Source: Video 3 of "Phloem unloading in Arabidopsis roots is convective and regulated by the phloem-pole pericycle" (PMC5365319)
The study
The authors use live imaging, electron microscopy and mathematical modelling to ask how small solutes and proteins carried in the phloem, the sugar-transporting tissue, leave it near the growing root tip.

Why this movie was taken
It is one of a set following fluorescent proteins of different sizes after photobleaching. The root of a living, intact transgenic Arabidopsis plant is filmed in situ by confocal microscopy. Free GFP (27 kDa, green) is made in companion cells under the SUC2 promoter and leaks into the sieve elements (the phloem's conducting cells), giving a constant supply. GFP in the region where phloem contents exit was photobleached, and the movie follows what comes after. Single panel; the tapered root end is on the right in the first frame. A title is overlaid at the start. The printed date and clock run from 11:47:15 AM to 7:34:13 PM on 8/14/2015, about 7 h 47 min. Frame interval and scale are not given.

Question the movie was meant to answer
After photobleaching, where and how does GFP fluorescence change in the root over time?

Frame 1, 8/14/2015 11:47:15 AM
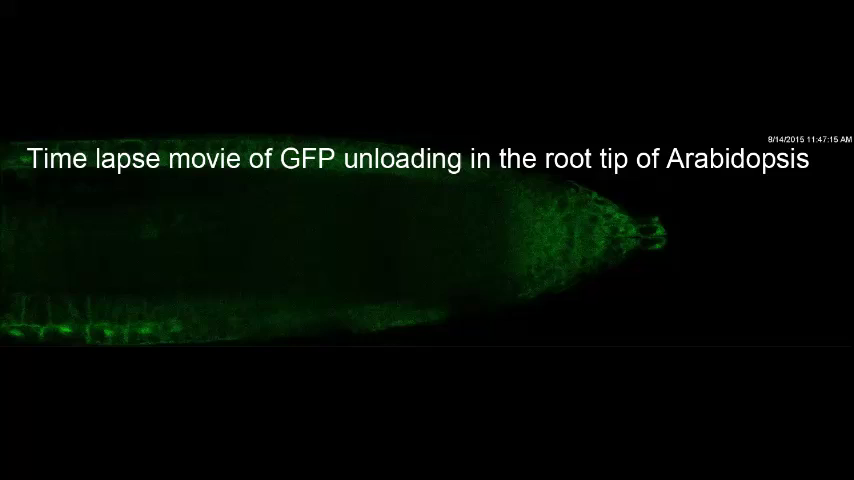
Sugar and protein reach this growing root tip through the phloem, whose sieve elements carry sap under pressure toward the meristem, where dividing cells consume it. Companion cells further up the plant make free GFP under the SUC2 promoter, and it leaks through plasmodesmata into the sieve elements and travels with the sap. Near the tip, the protophloem files end their working length in the unloading zone. Other work shows that GFP of this size can leave there through plasmodesmata and spread cell to cell into the surrounding meristem. Since bleached GFP does not regain its fluorescence and SUC2 is not normally active in the tip, returning signal should mainly report fresh GFP arriving by phloem, or unbleached GFP spreading from neighbouring cells.

At this moment the unloading zone has been emptied of fluorescent GFP, though not of protein: the stele and inner tissues are nearly black, and no phloem file can be made out. Signal persists in the root cap and extreme tip, with a fairly abrupt rear edge that probably marks the bleaching limit, and in outer cells along the flanks further back. These cells probably hold GFP delivered earlier, although wall autofluorescence could contribute. The dark centre is the baseline for detecting new delivery.

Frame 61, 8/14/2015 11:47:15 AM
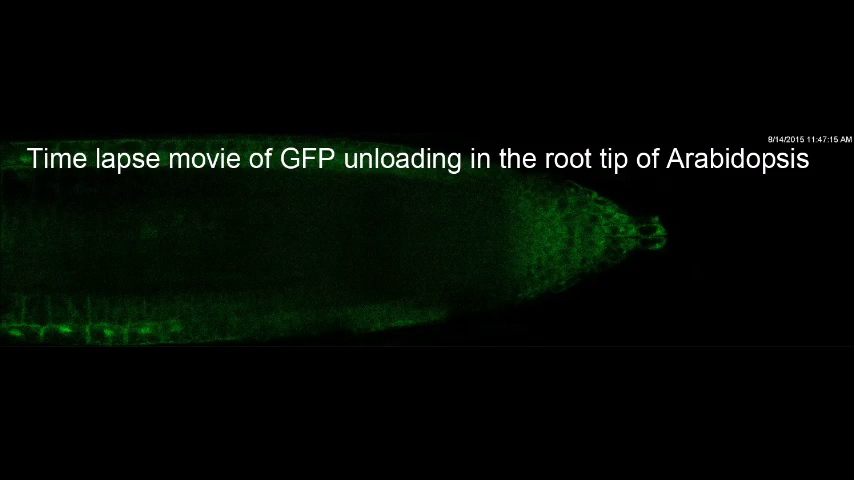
The root has had no time to respond: the clock still reads 11:47:15 AM, so this is the same moment held under the title, and the faint grain that appears in the dark stele is compression, not GFP arriving. The unloading zone remains at its bleached baseline, with no phloem file refilled and no advance of signal from the cap into the meristem.

The held view does help with what the surviving signal is. In the outer cells on one flank further back, compact bright bodies sit at roughly one per cell, probably nuclei or dense cytoplasm, since free GFP is small enough to enter nuclei. In the cap, signal surrounds dark spaces that are probably vacuoles. Both patterns fit soluble GFP inside living cells better than wall autofluorescence alone, so these cells may be unbleached reservoirs from which GFP could spread inward, a route to be distinguished from fresh phloem delivery.

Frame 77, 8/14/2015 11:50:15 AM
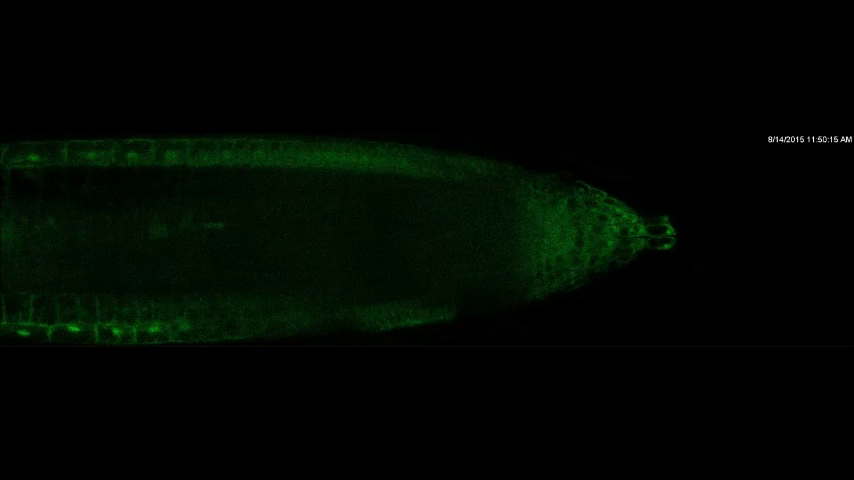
GFP may be starting to reappear in the phloem, three minutes into the clock. A short, narrow streak aligned with the root axis has appeared in the dark stele, at the shootward side of the bleached zone. Its shape and position suggest part of a protophloem sieve element, or a cell against it, receiving GFP. But it is isolated, with no file traceable back to the source, so a slight focus shift could also have exposed it. A fainter patch just behind it was already there and moves with the tissue, so not all the earlier faint stele signal was compression.

The surrounding meristem stays dark and the cap's signal has not spread shootward, so any delivery has not yet produced visible unloading. The second flank, no longer under the title, also has one nucleus-like body per outer cell. The whole root has moved slightly tipward, almost uniformly, which fits elongation behind the field pushing the tip forward, though drift is possible.

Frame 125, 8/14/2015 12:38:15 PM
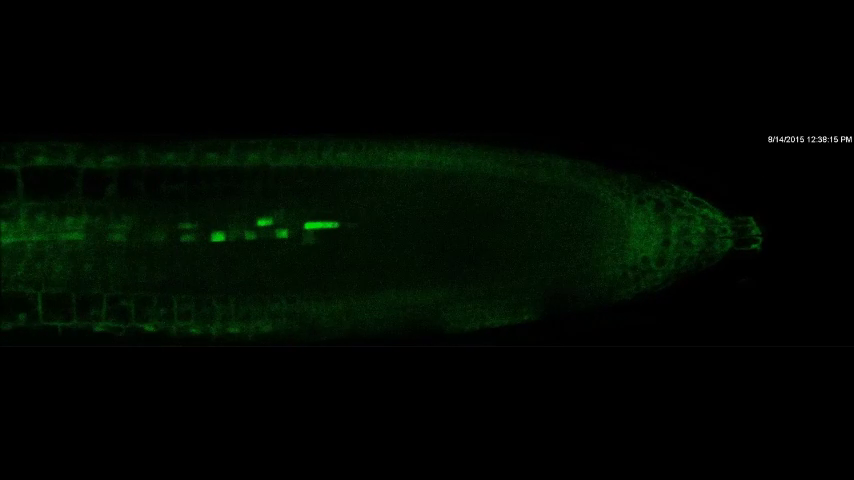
GFP is now returning to the end of the phloem cell by cell, while the meristem ahead stays dark. The first streak persisted and brightened, so it was not just a focus shift. It belongs to a narrow axial file. Squarish cells then lit up in a row on each side of that file and kept their order as the tissue moved tipward, so this is refilling, not drift. The layout resembles protophloem sieve elements flanked by phloem-pole pericycle cells, as labelled in another movie of this study, although some flanking cells could be companion cells. In the axial file, just after 12:00, the brightest signal moved one cell tipward within about five minutes as the cell behind dimmed. From about 12:20 the next cell filled too, and a faint one now lies beyond, as expected if maturing sieve elements open to the file one by one.

Strong flanking cells sit beside nearly dark ones. Other work describes phloem protein entering pericycle cells in distinct pulses, or "batch unloading" (PMC7210759), which would give this patchiness; partial focus could add gaps. Two strands with diffuse signal around them are also entering from the shootward side, but they advance at about the root's own pace, so elongation may be carrying in less-bleached tissue. The cap shows no shootward spread, which argues against it as the source.

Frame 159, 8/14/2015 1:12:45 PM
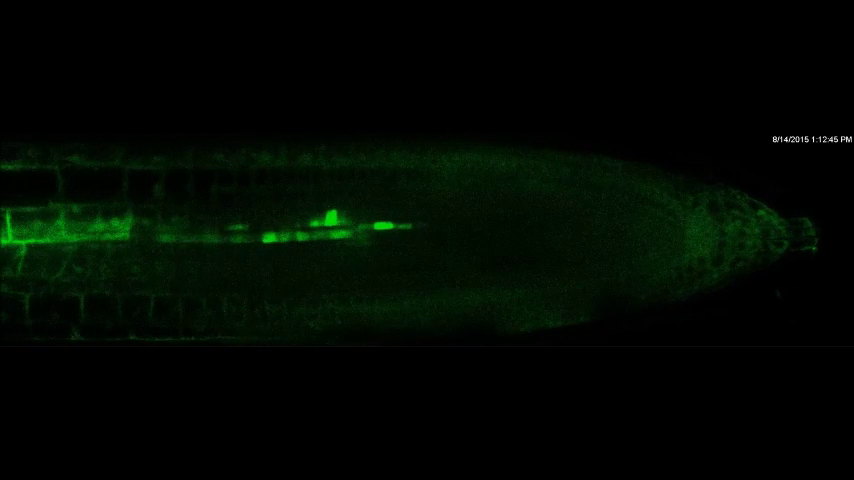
GFP is now entering cells beside the sieve-element file in pulses, as well as moving along it. A broad cell against the file, barely visible at first, becomes one of the brightest in the stele by about 12:50 and stays so, while most neighbours remain dark. Its width and place suggest a phloem-pole pericycle cell, filled in a batch through plasmodesmata. The outer flank cells had already been losing their nucleus-like bodies gradually, so slow focus drift may exaggerate this jump but does not readily explain a change confined to one cell.

In the axial file, the brightest signal steps one cell tipward at about 12:43 to 12:46, and the cell behind falls to less than half by about 1:00. The faint cell ahead brightens only weakly. After this step the front keeps a constant distance from the cap, so its remaining movement is growth. In one flanking row, dim gaps fill, leaving a nearly continuous strand.

Further shootward, the stele brightens up to a sharp edge that travels with the tissue. This supports growth carrying in less-bleached cells, but their brightening suggests fresh delivery or better focus too. The meristem ahead stays dark.

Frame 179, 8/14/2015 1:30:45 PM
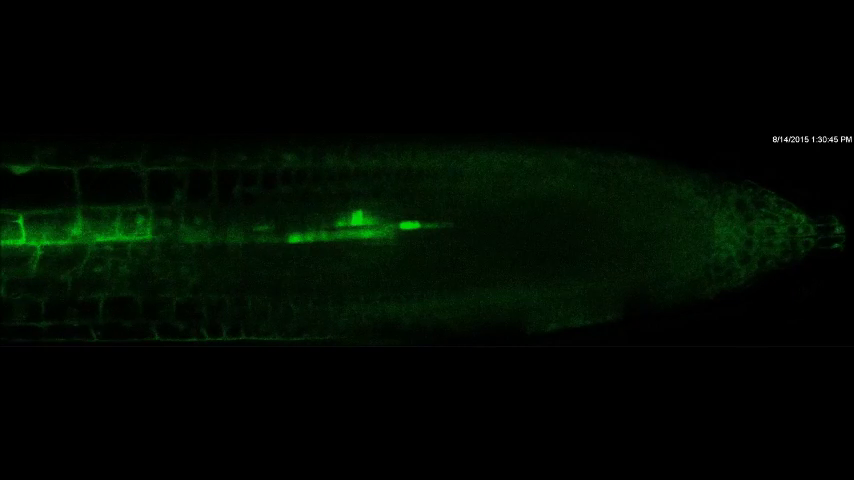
Unloading is now spreading locally, from the filled cells flanking the sieve-element file into their immediate neighbours, rather than moving forward along the file. Just tipward of the broad pericycle-like cell, a faint haze becomes clear signal in the adjoining cells, and the flanking row on the other side fills further at its tipward end and evens out. This gradual spread, over about 18 minutes, fits GFP diffusing through plasmodesmata, though slight defocus could soften the edges. The narrow lane between the two rows, in line with the leading cell and so probably the sieve elements themselves, stays darker than either row; GFP may pass through it without accumulating, or it may lie partly out of focus.

The leading bright cell and the faint one ahead keep their distance from the tip and move with it almost exactly, so their displacement is growth, not transport. The sharp contrast between this cell and its neighbours persists, suggesting GFP leaves it slowly.

Further shootward, the stele's diffuse fill gives way to bright cell outlines, including at its tipward edge. That edge therefore probably coincides with a cell end, perhaps where exchange is limited, although the simultaneous change in the outer cells suggests a focus shift. The meristem remains dark.

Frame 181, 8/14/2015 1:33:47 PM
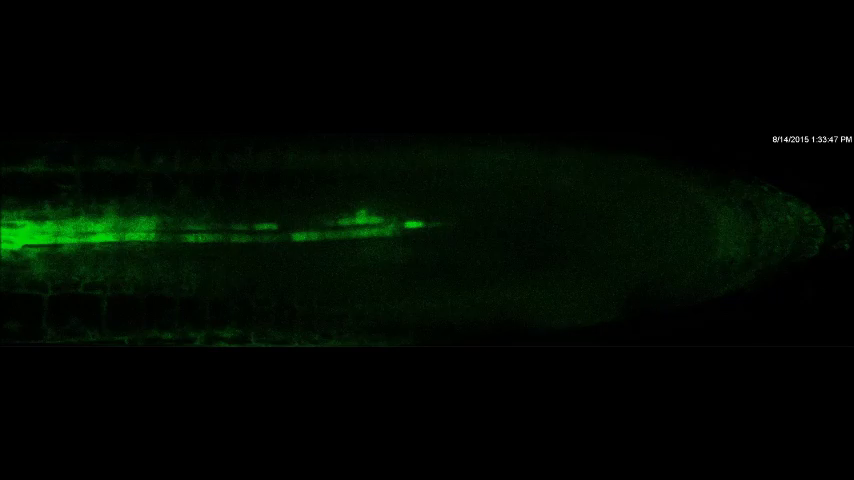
Two GFP-bearing strands now connect a strongly filled stele further back with the cells that had seemed isolated near the front. Most of this sudden change is probably a new focal plane, because within three minutes the box-like cell outlines disappear, the outer walls fade and the cap shows different cell layers. The jump in stele brightness is therefore not a delivery rate.

What the new plane reveals is still informative. GFP fills long, narrow cells in the stele, and the two strands continue tipward with brighter and dimmer segments. They run on either side of a dark lane that lines up with the leading bright cell. The lane is probably the sieve-element file, and the strands are more likely the cells it unloads into, phloem-pole pericycle or perhaps companion cells, than the conduit itself. Signal still drops near the earlier edge, but the strands cross it, so that edge is not a complete barrier to axial continuity.

The leading bright cell keeps its place in the file, with only a faint trace ahead. The meristem remains dark, and most stele signal stays within the stele, with only haze beside it.

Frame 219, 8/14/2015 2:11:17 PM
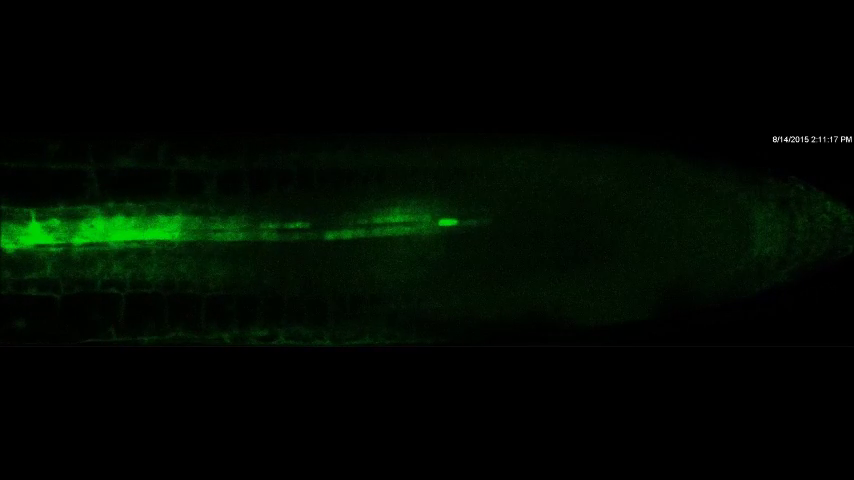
Phloem delivery may be outpacing loss in the shootward stele. GFP there rises by about 15 percent in the first 20 minutes, filling dim gaps between cells, and then levels off. A gradual rise is better evidence for delivery than the earlier focus jump, although returning cell outlines show that the plane is drifting again. Faint signal also builds in cells just past the sharp edge and beside the stele, fitting slow passage through plasmodesmata, with some out-of-focus light possible.

Near the front, the compact bright patch in the broad pericycle-like cell fades while signal along its neighbours becomes more even. GFP is probably spreading out of it, though a small focus change could contribute. The leading cell stays sharply bright, with only a dim tail ahead, and the meristem remains dark.

Cells nearer the tip move farther than those behind, so the space between the stele edge and the leading cell lengthens slightly. This stretching shows true elongation within the field, not just drift, and the edge is carried by growth without overtaking cells.

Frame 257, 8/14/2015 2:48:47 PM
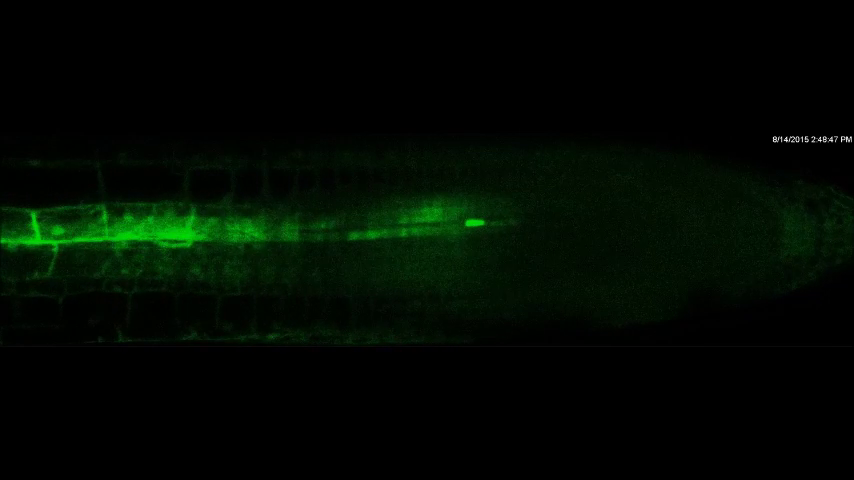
GFP now fills the cells around the phloem more widely. Haze builds in stele cells just past the old sharp edge and softens it, while near the front signal in the cells on both flanks rises by more than half. The two strands there stay about as bright as before but lose contrast, because the dark lane between them and the tissue outside them brighten. This fits GFP moving sideways through plasmodesmata, but the gradual blurring suggests focus drift contributes, so the earlier fading of the broad cell may have been partly focus too.

Further shootward, the uneven fill gives way to large cells with GFP along their margins and cross walls and in a rounded, probably nuclear body. The darker interiors are probably vacuoles, which exclude cytosolic GFP. These may be pericycle or endodermal cells drifting into focus. A cross wall at the old edge supports its being a cell end.

The shootward cells barely move, the edge moves more, and the leading cell and cap move most and almost equally, so elongation is concentrated behind that cell. It stays sharply bright, with little signal ahead in the meristem.

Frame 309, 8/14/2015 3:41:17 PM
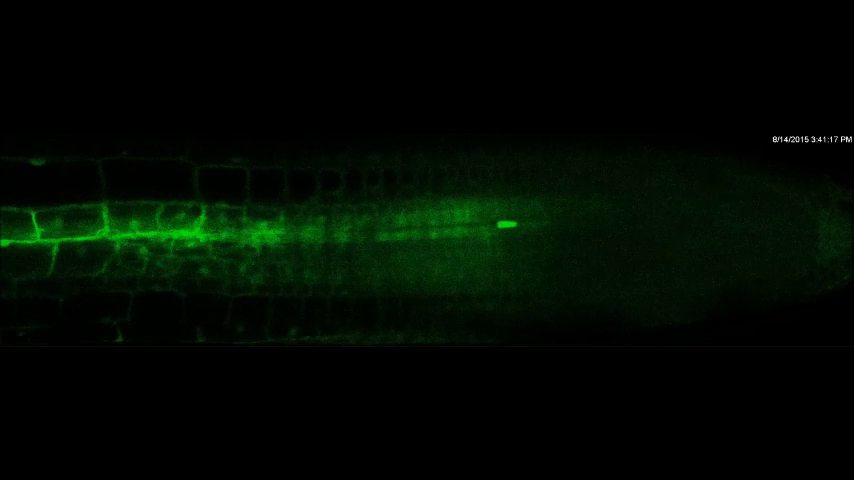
GFP is spreading sideways from the rows flanking the front sieve-element file into surrounding cells, so contents are being unloaded broadly around the zone rather than pushed on toward the tip. The two narrow strands lose contrast while haze rises gradually beside them, mostly across the stele on one side, and reaches about level with the leading cell, at most slightly past it. A steady rise over 52 minutes fits diffusion through plasmodesmata, though out-of-focus light probably adds to it, and sharper outer cell outlines show that the focal plane has drifted again.

The leading cell stays bright and sharp-edged, with only a faint trail ahead. It ends the dark lane between the strands, so it is probably the last sieve element of this file or one still maturing. It has been the front cell since about 12:46 and has kept its contrast for nearly three hours while cells around it exchanged GFP, so it is probably poorly connected, or holds bound or trapped protein. It may therefore be a poor guide to the unloading front.

Further shootward, a mesh of GFP-lined cells, some with probable nuclei, becomes clear on the same side of the stele. Tissue behind the leading cell keeps lengthening while that cell does not.

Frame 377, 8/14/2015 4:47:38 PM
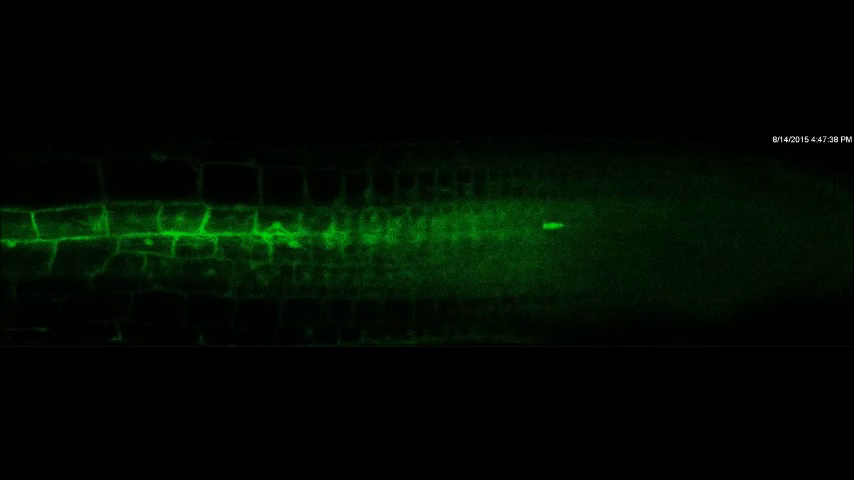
GFP is evening out across the inner tissues of the unloading zone, as expected if phloem-delivered protein keeps diffusing between cells through plasmodesmata. Over 66 minutes the two strands beside the sieve-element lane lose contrast. The brighter side of the root axis fades somewhat and the dimmer side rises until they match, with most of that rise complete by about 4:15, and signal becomes more continuous with the shootward stele. Some of this blurring is probably focus drift. Outer cells beyond a fairly distinct lateral limit stay much dimmer and show no gain, so outward spread remains restricted or very dilute.

The haze now reaches slightly past the leading cell, but that cell moves tipward too, so much of the front's apparent advance is growth; true gain into the meristem is small. The cap has left the field, consistent with continued elongation.

Directly behind the leading cell, the dark lane between brighter rows partly fills. This lane is probably the sieve-element file, so the cell stays bright without a visibly full conduit feeding it in this plane. Its forward tail fades into the haze, supporting retained GFP with little exchange.

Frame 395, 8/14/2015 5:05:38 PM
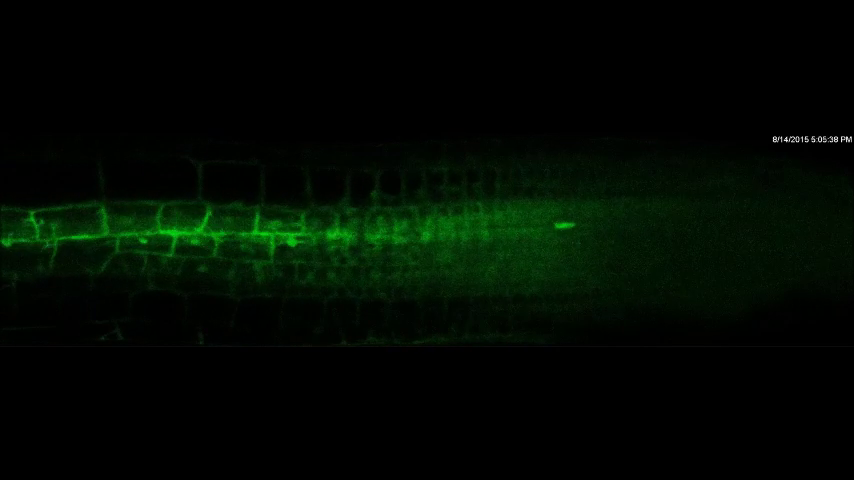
GFP distribution in the unloading zone is now close to steady: over 18 minutes the haze around the front neither clearly brightens nor overtakes the leading cell, and it still falls off at the same lateral limit. Phloem supply is probably near balance with outward diffusion and dilution by growth, though the slightly changing focus could hide a small trend.

The clearest activity is inside the shootward elongated cells. Their cross walls hardly move, but the GFP-filled cytoplasm rearranges within minutes: thin strands shift, a bright mass beside the central strand flattens, and a compact body becomes visible against it and persists. This fits streaming of a thin cytoplasm around large vacuoles, with the body perhaps a nucleus or cytoplasmic pocket. It also shows that these cells are alive, and that local brightening here need not mean new delivery.

The leading cell moves tipward while those cross walls stay put, so the tissue between keeps elongating. The cell remains sharply bright, and the meristem ahead shows only faint signal.

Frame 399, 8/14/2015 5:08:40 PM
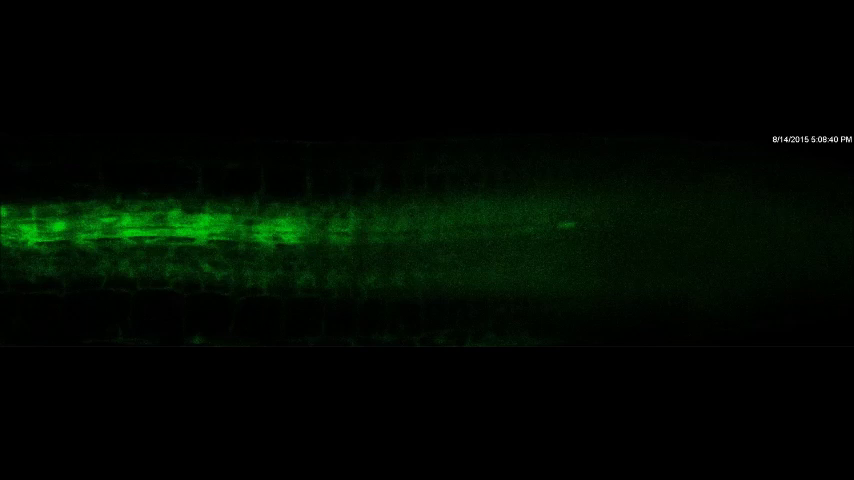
The phloem-fed stele still holds far more GFP than the cells around the front. The switch within three minutes from large, GFP-lined cells to long, narrow, filled ones must be mainly a new focal plane, not a burst of delivery. These narrow cells are probably phloem with its companion cells and neighbouring parenchyma. Compact oval bodies among them are probably nuclei, and thin dark lines may be walls or GFP-free xylem. The vacuolated cells seen before probably belong to a layer around this core.

In this plane the strong signal drops sharply near a cross wall seen in the last frame, with only weak, broken strands continuing tipward. The evening-out reported earlier therefore did not extend through the whole stele: a steep axial difference remains.

The leading cell has dimmed almost in place along with the surrounding haze, so this is best read as defocus, not GFP release. The meristem ahead shows no visible gain, and outer tissues stay dark.

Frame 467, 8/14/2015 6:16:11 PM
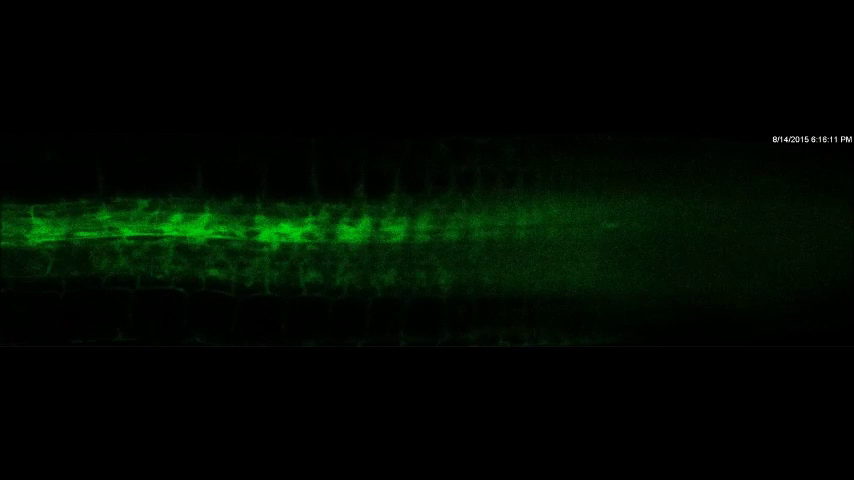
GFP is filling the stele cells tipward of the steep drop, one segment after another. Over 67 minutes the nearest dim segment brightens first, the next follows from about 5:41, and a third is faintly rising. This gradual, ordered gain fits phloem delivery and exchange through plasmodesmata better than another focus jump, though slow drift may contribute. The meristem shows no comparable gain.

The dark gaps between segments cross several files and repeat with the outer cells' cross walls, so overlying cells may shade the stele; the gaps need not be empty cells or barriers, and part of the earlier "drop near a cross wall" may be optical.

The segments lengthen as they move tipward, while the cross wall behind them hardly shifts and the leading cell travels farthest, so elongation continues as GFP fills in. That cell fades slowly, without a clear rise beside it. Defocus, growth dilution or slow GFP loss could explain this, so its retention is no longer certain.

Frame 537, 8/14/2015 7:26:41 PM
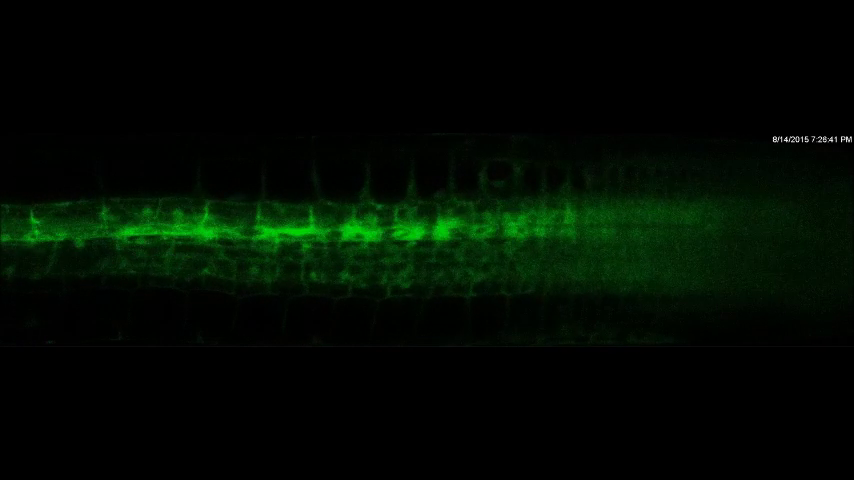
GFP keeps filling the stele in order toward the meristem. Over 70 minutes the dim segments nearest the supply become strongly bright, and those ahead rise gradually, most clearly after about 7:00. This supports continued phloem delivery and exchange through plasmodesmata. Focus drift also contributes, because further back the broad filled core gives way to a narrow strand beside vacuolated cells. Some newly bright segments have dark centres, probably vacuoles or out-of-plane gaps, so they may be cells receiving GFP rather than sieve elements.

The bright segments lie roughly level with the outer cells' cross walls and the gaps between them, so the banding is probably still partly optical.

Haze now reaches further into the meristem on both sides of the axis, but cells there are also carried tipward while walls further back stay put. Growth therefore accounts for part of the advance. The leading cell can no longer be identified. Outer cells gain faint outlines and one ring-like profile, probably cytoplasm around a vacuole, but remain much dimmer, so outward spread still looks limited.

